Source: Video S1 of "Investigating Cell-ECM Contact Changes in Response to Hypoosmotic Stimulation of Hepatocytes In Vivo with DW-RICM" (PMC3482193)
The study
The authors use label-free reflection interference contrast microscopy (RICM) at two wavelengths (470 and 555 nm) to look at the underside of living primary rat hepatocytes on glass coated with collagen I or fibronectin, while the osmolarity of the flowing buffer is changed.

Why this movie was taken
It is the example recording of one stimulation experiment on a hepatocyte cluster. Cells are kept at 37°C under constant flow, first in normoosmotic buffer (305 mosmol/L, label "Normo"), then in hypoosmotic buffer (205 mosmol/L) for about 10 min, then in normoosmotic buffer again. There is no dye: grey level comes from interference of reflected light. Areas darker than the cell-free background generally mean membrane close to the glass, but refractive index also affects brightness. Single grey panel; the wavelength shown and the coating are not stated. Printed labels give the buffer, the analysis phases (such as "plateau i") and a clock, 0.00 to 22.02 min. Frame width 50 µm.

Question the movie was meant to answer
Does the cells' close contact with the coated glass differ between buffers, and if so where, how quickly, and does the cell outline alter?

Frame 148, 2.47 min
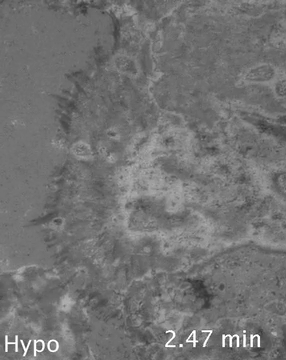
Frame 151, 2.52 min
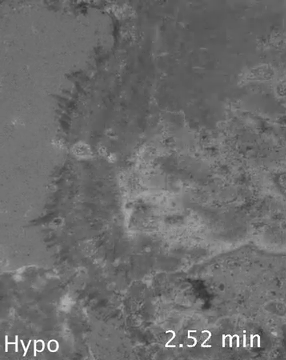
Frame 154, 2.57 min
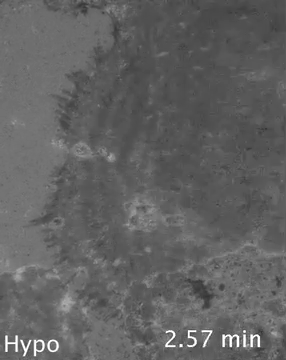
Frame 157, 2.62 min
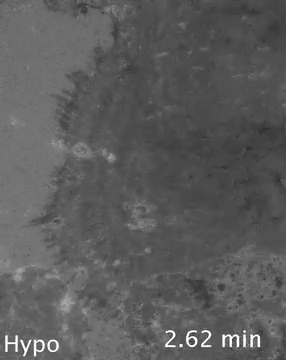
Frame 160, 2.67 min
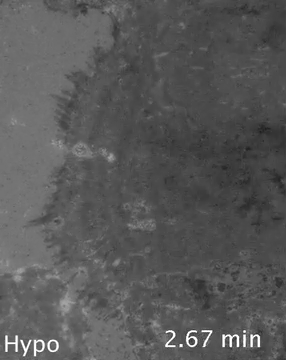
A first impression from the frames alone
Dilution gives a fast overshoot of close contact that mostly reverses while the buffer stays dilute. Seen: about 25 s after the label changes, nearly all basal membrane goes from a mosaic, partly paler than bare glass, to an even grey darker than glass within about 15 s. It is darkest near 2.7-2.8 min and has mostly paled by about 4.3 min, while bare glass stays constant. Known: swelling typically peaks after one or more minutes and volume recovery takes several minutes. Inference: the contact change is too brief to report volume alone. It may report a transient pressure or water imbalance across the basal membrane and thin cleft: water is drawn from the cleft into the cell, then the cleft refills. Brief cortical tension that later relaxes is an alternative.

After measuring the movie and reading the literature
Diluting the buffer briefly presses cells onto glass
In this one recording of a liver-cell cluster, diluting the buffer made the cells' underside darken, as expected if it moved closer to the glass, within about 15 seconds, and most of the change away from the free edge faded over 1-2 minutes while the buffer stayed dilute, a peak the authors already plot and explain as swelling followed by volume recovery.

Volume, the second wavelength and cleft fluid cannot be tested in this movie, so what follows separates a seen brightness change from an untested cause.

The observation is real in the one cluster filmed. Before dilution the underside is a mosaic averaging slightly brighter than glass (1.04). About 27 s after the label changes it darkens, reaching 0.68 at 2.75 min. All 123 blocks measured take part, and the earlier pattern vanishes: correlation zero. By the paper's contact cut-off, on this one wavelength, contact rises from 30% to 98% of the masked area. In dilute buffer the cells pale again with a 44 s time constant; 109 of 123 blocks regain over half by 4.3 min. Glass is steady and the image shifts by under 0.6 pixel.

Several measurements narrow this. Edge blocks regain only 44% against 73% inside, a lower-left patch never properly recovers, and a second, smaller dip near 5 min touches 116 of 123 blocks. The median outline barely moves, though its mean shifts 5 pixels. Late contact is 47%, not the original 30%.

A simple reflection model says dilution of the cell contents at a fixed gap would not give this darkening, so the membrane probably moved closer; the deepest values are darker than the model comfortably allows.

The first reader argued that the change is too brief for volume. That premise is weak: rat collecting-duct cells swell in under a second and recover with a 9 s constant, under stronger dilution, though cultured lines are slower. The return to normal buffer brightens 108 of 123 blocks, as expected if contact follows volume. Cleft exchange gets mixed support: darkening is larger and recovery slightly slower away from the edge, but the interior also recovers more completely. The second dip fits none of these simply. Swelling with volume recovery remains likeliest, unproven.

The source paper already reports the transient. Its text cites this video for fast swelling and rapid volume decrease, describes the quick fall in contact, and plots a 2.6-fold overshoot settling near 1.5-fold in another cluster, Fig 2c. It states that flow controls showed no contact change, data not shown. Table S1 was not available. Nothing beyond an untested mechanism and descriptive detail is new.

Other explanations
1. Cleft water or pressure imbalance distinct from volume: about 20%. For: darkening is larger further from the free edge (rho 0.50), and recovery to each block's own 4.3-min level is slightly slower there (rho 0.30; median 42 s inner, 36 s edge), as slow refilling of an inner cleft predicts. Against: the interior recovers a larger fraction than the edge (rho 0.58); cell thickness could also give the gradient. No measurement of cleft fluid exists. It could accompany swelling.
2. Transient cortical tension or contraction: about 8%. For: tension can relax within a minute (general knowledge). Against: little change in median outline, opposite sign on the return; in another cell type traction falls as cells swell. No inhibitor test.
3. Refractive index change alone, constant gap: about 5%. Against: wrong sign in the model. Not excluded without the second wavelength; it may affect amplitude.
4. Focus, lamp or flow artefact: about 2%. Against: steady glass; the paper's flow controls (data not shown).

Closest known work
Nearest: PMC3482193 (source, opened): same experiment and same overshoot, plotted in Fig 2c and explained as swelling plus RVD. Left as new: only the untested cleft idea and descriptive detail (block counts, edge-interior difference, second dip in this movie).
PMC2809319 (opened passages): fast swelling and RVD without lag to a raised steady volume in rat collecting-duct cells; volume not contact, other cell type, stronger dilution, faster.
PMC10579240 (opened passages): traction falls as cells swell and changes again as volume recovers; force not gap, other cells.
PMC12632835 (opened, no osmotic passage): label-free interface imaging of adhesion; not this effect.
Other search hits were seen only as openings; none of those openings reports a cleft-exchange contact transient.

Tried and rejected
Edge-parallel bands as an in-movie thickness readout: visible near the rim but no measurable sweep, so no volume trace. Travelling front: half-fall differs by only about 1.5 s per 100 px in each axis. My first description of the second dip near 5.0 min as patchy was too narrow: strongest at lower right but above 0.01 in 116 of 123 blocks, absent on glass; cause unknown. My first statement that half-recovery shows no spatial order was too simple: weak and opposing edge-interior trends exist. Frame repeats, shift, focus and lamp do not explain the event; a display or registration step at 2.0 min precedes it.

